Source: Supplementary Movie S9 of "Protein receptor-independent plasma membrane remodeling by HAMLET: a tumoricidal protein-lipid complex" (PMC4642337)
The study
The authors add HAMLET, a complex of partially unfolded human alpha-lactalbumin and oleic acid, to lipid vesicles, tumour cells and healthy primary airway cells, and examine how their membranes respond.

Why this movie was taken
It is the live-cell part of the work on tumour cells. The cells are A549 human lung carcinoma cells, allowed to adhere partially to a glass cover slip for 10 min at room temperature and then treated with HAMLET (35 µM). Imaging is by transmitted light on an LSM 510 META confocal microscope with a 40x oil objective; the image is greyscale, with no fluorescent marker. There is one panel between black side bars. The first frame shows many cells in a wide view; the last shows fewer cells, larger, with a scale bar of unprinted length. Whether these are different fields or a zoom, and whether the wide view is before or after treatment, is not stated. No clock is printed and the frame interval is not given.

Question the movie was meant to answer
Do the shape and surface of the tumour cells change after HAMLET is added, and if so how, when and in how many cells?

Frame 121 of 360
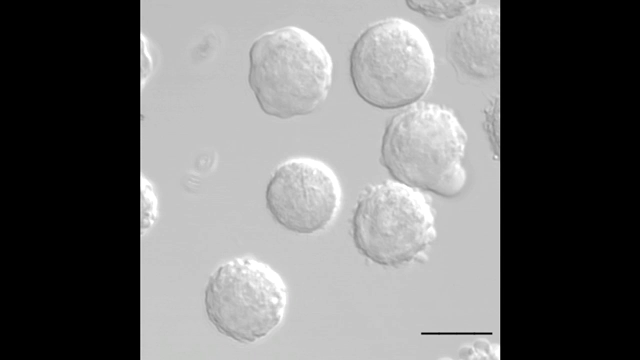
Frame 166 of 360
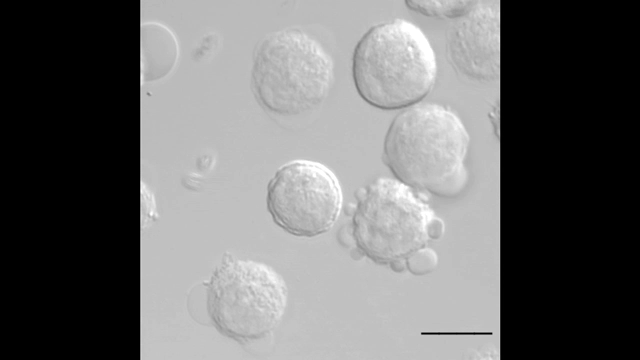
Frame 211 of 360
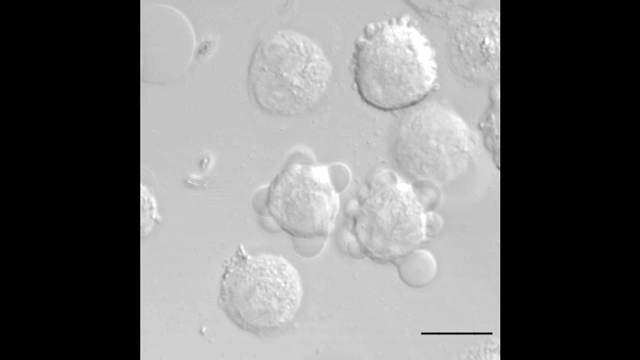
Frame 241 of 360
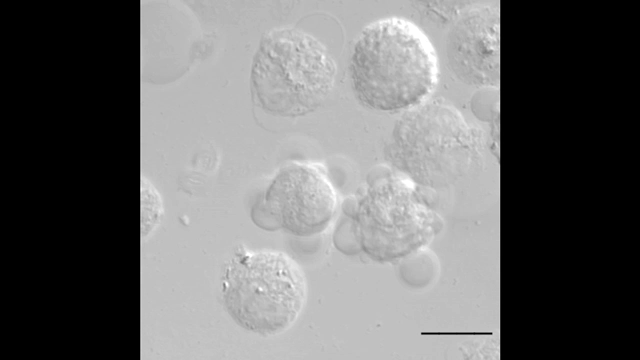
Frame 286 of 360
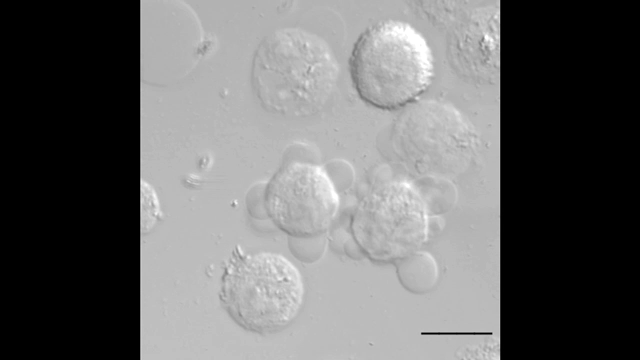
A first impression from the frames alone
A single membrane balloon grows to more than a cell diameter while its contents fade gradually. Seen: membrane lifts off the flank, then forms one granule-free balloon that grows from about 0.6 to about 1.3 cell diameters. Its inside fades step by step towards the contrast of the medium. Its edge nearly stalls around 256-301, then moves out again by 316. Known: ordinary blebs stop growing and are retracted by a rebuilt cortex, and membranes rupture after only a few percent of direct area stretch. Inference: this much area must come from folds, microvilli, flow from the rest of the cell, or internal membranes. Gradual dilution suggests the balloon membrane passes water and ions but holds larger molecules. A membrane leaky enough to swell yet intact enough to keep its tension for this long is the most striking structure here.

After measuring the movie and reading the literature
A dying cell's membrane balloon swells and pales
After HAMLET treatment, one tumour cell at the edge of view puts out a single smooth membrane balloon that grows wider than a cell while its contents become paler, which fits the swelling blebs of dying cells, but the movie cannot tell dilution from leakage.

What is missing comes first. Dilution and leakage could be told apart with a cytosolic fluorescent protein, dextrans outside and osmotic protectants; none can be run here. The one test available, contrast against volume at fixed focus, did not show leakage.

A rounded A549 cell just outside the left edge raises one smooth, granule-free balloon. Everything below is 1 balloon in 1 cell of 1 movie. I mapped the close-up onto the opening wide field and found the parent, an ordinary round cell almost entirely hidden by the crop. The movie is about 24 stills, mostly held for 15 frames, with no clock.

Growth is seen. Radius rises from 17.6 to 52.2 px while debris on the glass barely shifts, ending at about 1.3 typical cell diameters. The stall and restart is not secure: it lies between a defocused image and a possible time gap, with steps close to fit scatter.

Paling is seen as a net change. Contrast inside the balloon falls from 10-13 early to about 2 late, and does not fall further after frame 256. Background is mostly within 1.5 of zero. The largest step coincides with refocusing, and defocus alone can double the value.

Split by focus setting, the numbers do not favour one mechanism. Early, contrast is kept better than dilution predicts (166 to 196: 0.63 against 0.48), as if cytosol were flowing in. Across the refocus it falls faster (0.50 against 0.82). Then it matches dilution (226 to 301: 0.72 against 0.70), and over 226 to 357 it falls less (0.89 against 0.58). The one other measurable bleb also pales, but it lengthens from 35.5 to 53 px, so it is no evidence for leakage; five more could not be measured.

The first reader's selective membrane is therefore possible but undecided. The inference that so much area needs folds or internal membrane is reasonable: about 2.9 times the starting sphere, if both unseen parts are spherical.

No new mechanism is needed. HAMLET opens a cation current in cells and lets sodium into vesicles. Very large blebs are reported with pore-forming toxins, hypotonic shock and lytic death. The source paper reports blebs that merge, grow and may be polarized, and shows large clear ones, without measuring growth or paling in what I could read; Fig. S3 was unavailable. I rate this a new case of a known kind, of modest interest.

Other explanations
Within the bleb reading, two versions are not separated.
(a) Sealed dilution with cytosol inflow (the first reader): about 45%. For: 226 to 301 matches dilution (0.72 v 0.70) and contrast is maintained early. Against: 196 to 226 falls faster than dilution, partly across a refocus; late contrast stays flat while R still grows.
(b) Leakage of macromolecules as well as dilution: about 35%. For: 181 to 226 falls to 0.25 v 0.44; a related complex releases cytosolic GFP from MCF7 cells (PMC5680231). Against: the excess rests mainly on the refocused step; 226 to 357 shows none.

Other readings:
(c) Focus or flattening artefact of a constant-volume balloon: about 7%. R grows from 30.7 to 39.1 at steady debris sharpness (166-196), but focal height is not known, and the fading is clearly focus-sensitive.
(d) Ordinary pressure bleb of a living cell: about 3%; no retraction in any image.
(e) Other or unresolved: about 10%, including growth mainly by fusion of neighbouring blebs, which the paper reports generally; the base is out of view.

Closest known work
Nearest: PMC6586354 (passages opened): pore-forming toxins raise blebs that become almost as large as the corneal cells, seen by DIC, with bleb area tracked by video; A549 cells also tested. Same: very large blebs on permeabilised epithelial cells. Differs: agent; no contrast-against-volume measurement in the passages read. Left as new: only the HAMLET instance, one balloon's growth curve beyond a cell diameter, and its contrast curve.

PMC7750460 (passages opened): CHO cells in strong hypotonic shock merge blebs into one near-spherical 'cell-vesicle'; critical volume about 3.4 times, i.e. about 2.3 times area. Differs: imposed shock.
PMC6294780 (passages opened): balloon-like protrusions in pyroptosis and necroptosis; ion flux and swelling precede protein leak. Differs: trigger, cell type.
PMC3591364 (passages opened): HAMLET cation current and inhibitor effects. PMC5680231 (passages opened): liprotide releases GFP. PMC2826418 (passages opened): HAMLET leaks vesicles; A549 blebs over hours. PMC8293990 (passages opened): osmotic blebbing in pyroptosis. PMC3513597 (title and opening only): oncosis review.

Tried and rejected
My first reading, that loss exceeds dilution: dropped after splitting by focus setting. My claim that the lower-right bleb fades at near-constant size: withdrawn; it lengthens from 35.5 to 53 px. Fixed patches in 5 other blebs (four on the centre cell, one at right): unusable, spread up to 27 or contaminated by the cell body, so they neither support nor refute. Stage drift: rejected. Mean brightness inside minus outside: uninformative for a gradient-contrast image. Automatic circles on the lower-right bleb: misfits. Contrast x R^3 as a content estimate: rises to 196, falls by 226, then within noise; no conservation law claimed. Vesicle movies as controls: a different process.

